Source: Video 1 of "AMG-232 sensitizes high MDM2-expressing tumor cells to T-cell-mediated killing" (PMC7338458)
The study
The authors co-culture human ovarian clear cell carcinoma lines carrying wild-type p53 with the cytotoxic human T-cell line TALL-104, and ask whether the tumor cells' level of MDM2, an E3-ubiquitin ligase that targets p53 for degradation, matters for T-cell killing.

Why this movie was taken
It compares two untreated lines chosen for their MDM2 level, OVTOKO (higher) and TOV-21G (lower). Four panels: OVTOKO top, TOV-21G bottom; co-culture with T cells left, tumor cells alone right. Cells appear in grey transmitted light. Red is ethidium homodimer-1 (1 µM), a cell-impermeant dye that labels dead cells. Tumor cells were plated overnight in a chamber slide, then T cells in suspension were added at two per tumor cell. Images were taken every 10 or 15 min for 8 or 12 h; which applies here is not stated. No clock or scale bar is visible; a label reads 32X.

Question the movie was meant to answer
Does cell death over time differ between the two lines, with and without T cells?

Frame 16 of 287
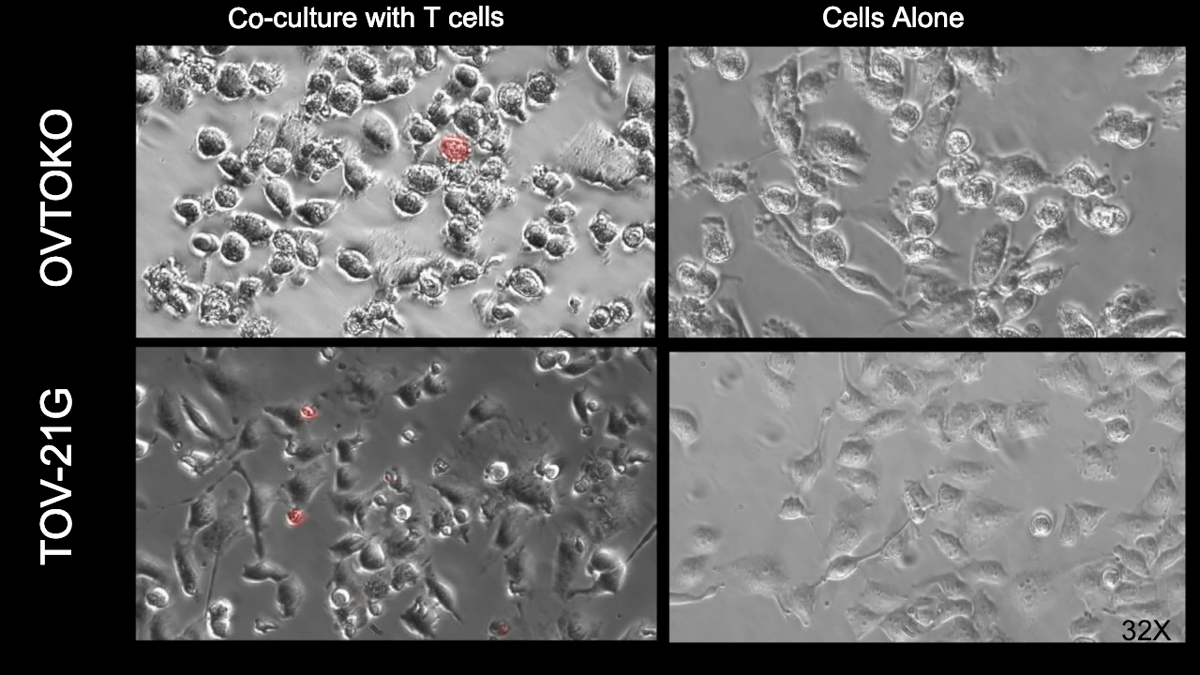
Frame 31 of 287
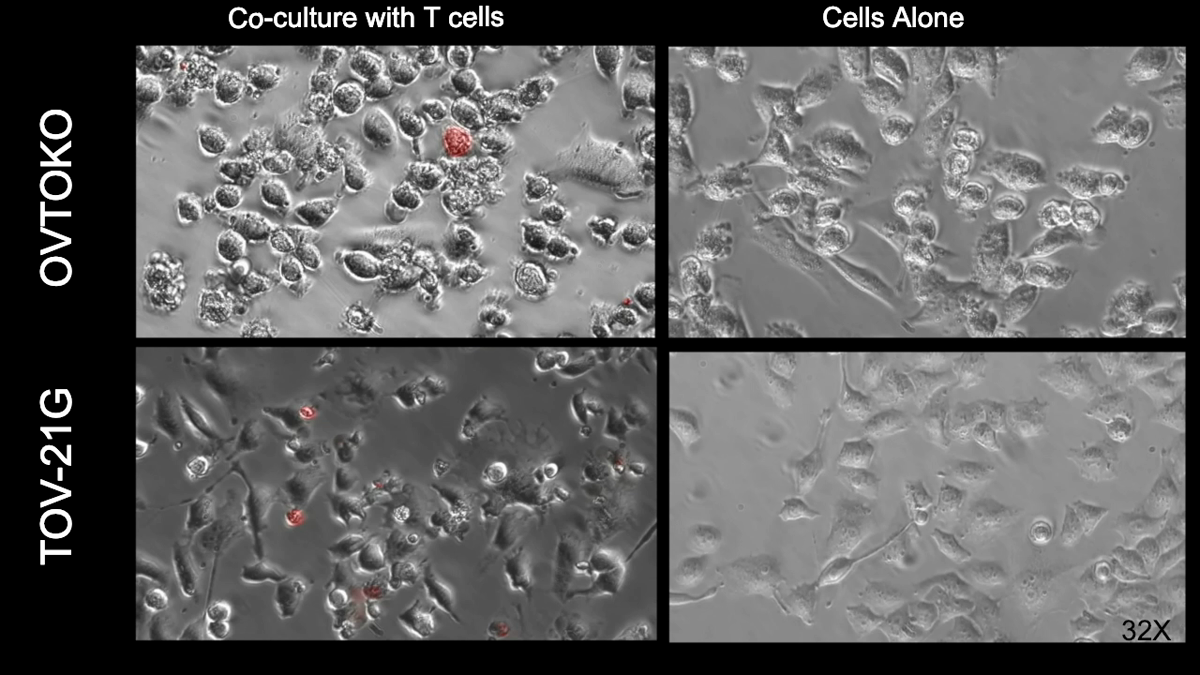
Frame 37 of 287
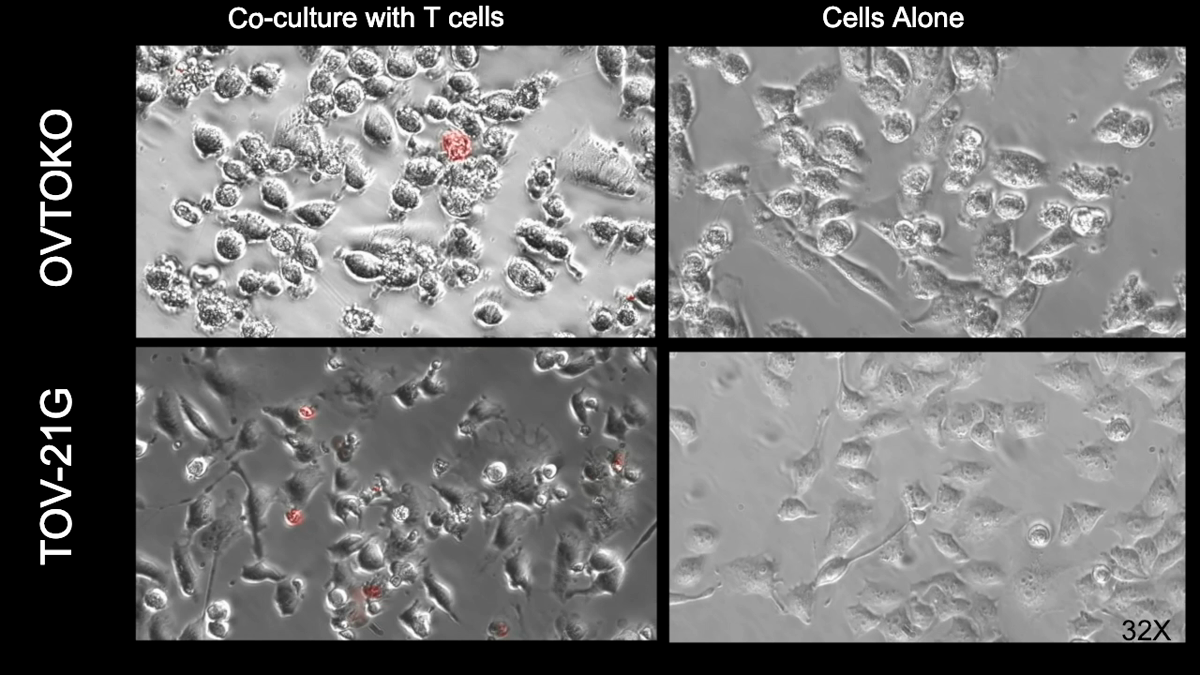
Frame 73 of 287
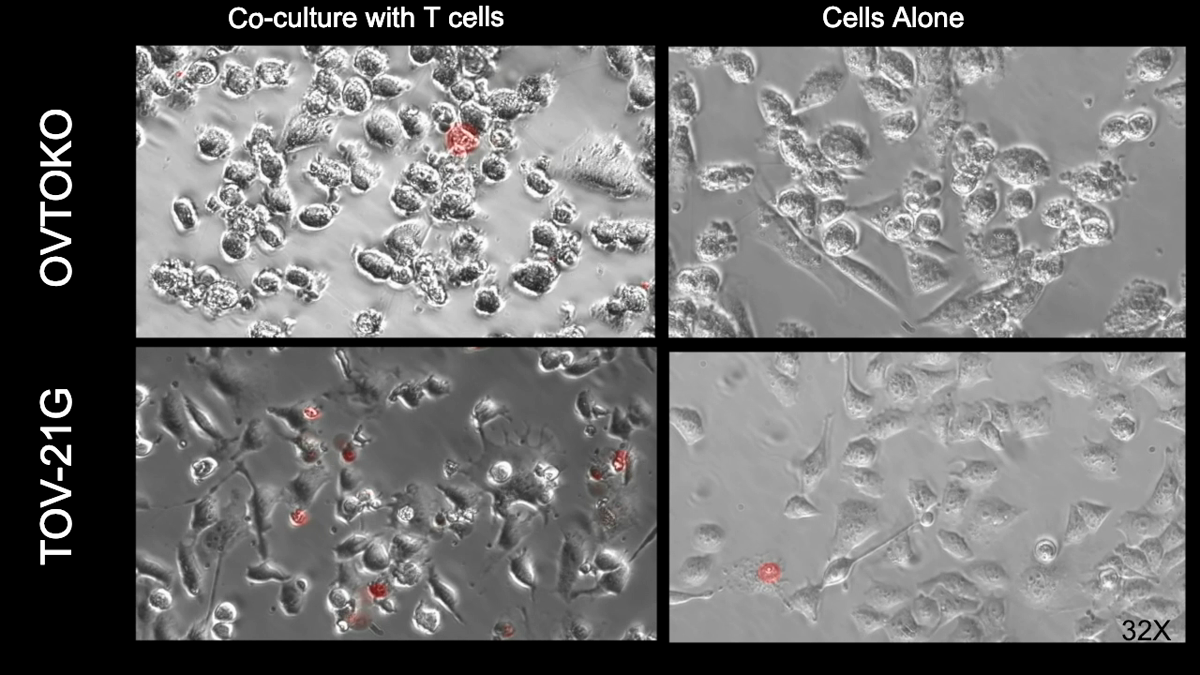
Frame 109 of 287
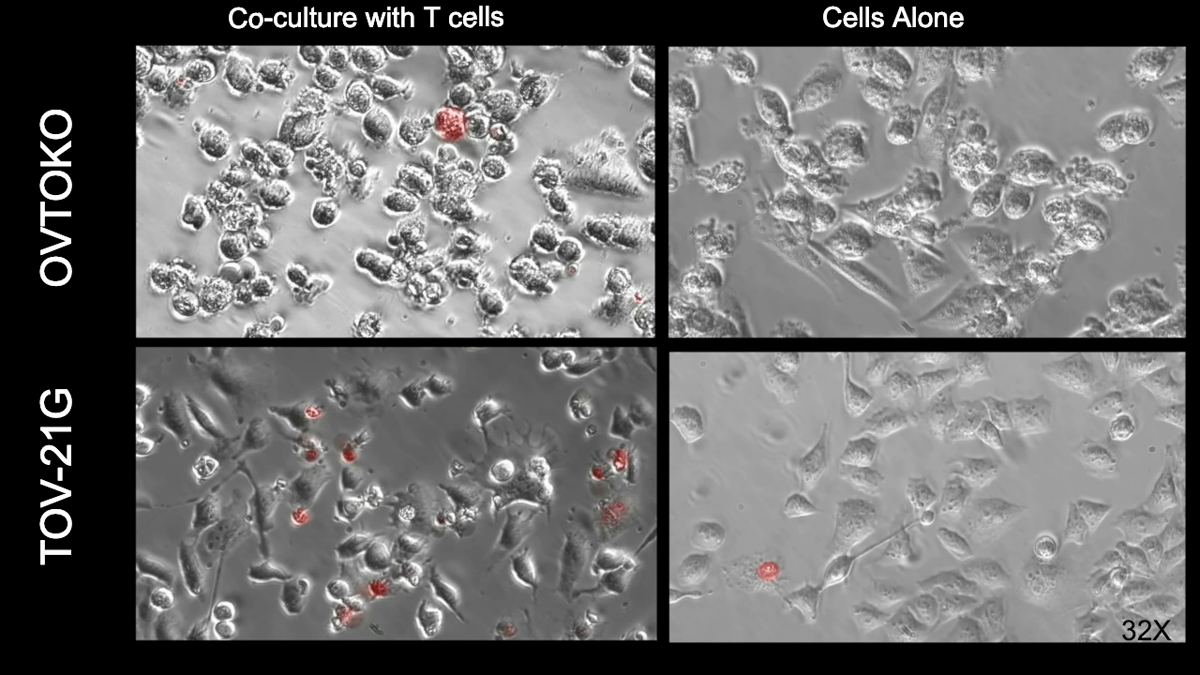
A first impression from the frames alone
Pale, smooth balloons come and go on OVTOKO cells for hours without dye entry. The close-ups show a clear, smooth, rounded body near this clump in frames 25, 31, 37, 49, 57, 81, 89 and 109-113, and a broad pale dome in frame 129. It changes position or partner, later disappears, and never becomes visibly labelled. The upper-edge balloon of frame 145 looks similar but takes up ethidium homodimer-1 within a few time points. A large clear bleb therefore does not by itself commit an OVTOKO cell to death. Inference: these cells may inflate large blebs and pull them back or reseal, and only some pass a point of no return. Membrane repair after perforin damage would be an attractive cause, but spontaneous blebbing fits equally well. One persistent ghost or vesicle rolling along the clump cannot be excluded.

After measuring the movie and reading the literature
Clear balloon beside tumor cells stays dye-free
One clear, shape-changing balloon moves among ovarian cancer cells for about two hours without visible death dye; it looks more like a single mobile body than repeated swelling and repair of cells, and its lack of dye does not prove that any cell was unharmed.

What could not be tested comes first: no marker shows a nucleus, a membrane, damage or repair, and 10-minute sampling cannot prove that a body seen in successive images is the same one.

What is seen is one clear, refractile body beside the lower-left OVTOKO clump in 14 of 14 successive images (frames 13-96, about 130 minutes), absent in the next two, and replaced by a pair of clear lobes in one image (frames 109-114). The file repeats each image six times, so the first reader's frames 109 and 113 are one sighting. The body twice moves nearly two cell widths between images, then stays almost still while its outline turns round, bean-shaped and two-lobed. A thread runs toward the clump in the early images. I infer one mobile or tethered body, at about 60%, rather than several balloons inflating in turn. A tumor-cell vesicle and a smooth T cell are about equally good identities; the texture measurement failed to distinguish the body from ordinary cells, and the TOV-21G panel contains smooth round small cells of similar size.

Separately, one large clump cell raises a broad dome at frames 133-138 and another at 151-156, with none between (not clearly at frame 129). That cell's box shows zero red in 43 of 43 images. For one cell, then, large blebs were not followed by detectable dye. OVTOKO without T cells also blebs reversibly, with no red in 43 of 43 images, though its blebs look smaller and no rate was obtained because the automatic detector failed.

The upper-edge contrast holds: a pale dome is clear at frame 147 and red rises from the next image. But absence of dye in a balloon is weak evidence. In File #4 one clear bleb swells on an OVTOKO cell that turns red, while the bleb averages no more than 0.23 units of red against up to 75 in the cell. The dye needs nucleic acid and the red layer seems thresholded, so an anucleate or slightly leaky body would look the same.

The paper reports dead/live ratios and neither figure nor legend treats blebs. Reversible blebbing, reversible T-cell damage and blebbisomes are published. A blebbisome in this tumor type would be a small new case, about 15% likely. The finding is an ordinary bleb event plus one unidentified body; a nuclear label, a membrane dye and images every few seconds would decide it.

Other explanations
1. Several cells inflating and retracting balloons (first reader). For: gap t16-t17, lobes t18, domes t22/t25. Against: unbroken t2-t15 and jumps of 38-45 px. About 25% for t2-t18, counted across the identity classes.

2. T cell with a trailing tail. For: mobility, thread, and smooth rounded small cells of similar size in the TOV-21G co-culture; the texture measure did not separate the body from cells. Against: glass-clear interior by eye in t7 and t18, large lobes. About 35%.

3. Ghost or apoptotic vesicle. For: clear interior; without nucleic acid it would not stain even if leaky (established knowledge of the dye). Against: repeated shape change. About 10-15%, within the vesicle share.

4. Perforin damage repaired, as cause of any dome. For: known elsewhere (PMC8410835). Against or missing: no dye pulse, no repair marker, blebbing without T cells. Under 10%.

5. Focus or interpolation artefact. Against: sharp rim in many acquired images. Under 5%.

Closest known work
Nearest: PMC11906356 (passages read), blebbisomes: nucleus-free blebbing, motile vesicles averaging about 10 and up to 20 micrometres, left behind in a retraction event. Same: lobed mobile clear body, stalk or thread. Differs: release and organelles were shown there with markers; here there is no scale, no marker and perhaps a tether. What would be new is only the cell type and the T-cell setting, both unproven.
PMC12540046 (opened): commentary on the same.
PMC9337749 (passages read): bleb growth and retraction in living cells, with growth over tens of seconds; same kind as t22/t25; 10-min images here cannot follow it.
PMC8410835 (passages read): reversible sublethal T-cell damage in melanoma, measured with reporters; here no damage was measured.
PMC9288431 (search result only): commentary on ESCRT repair against T cells.

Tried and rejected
Automatic disc/rim detector for counting balloons: top hits were ordinary cells and panel edges, known balloons missed; no balloon rate is claimed for co-culture or alone. Texture did not separate body from cells, and the radial rim fit gave radii of 2-12 px erratically. Rotating ('circus') bleb for t22-t25: not testable at this sampling. Whole-panel check by eye covered only two co-culture images and one alone image.

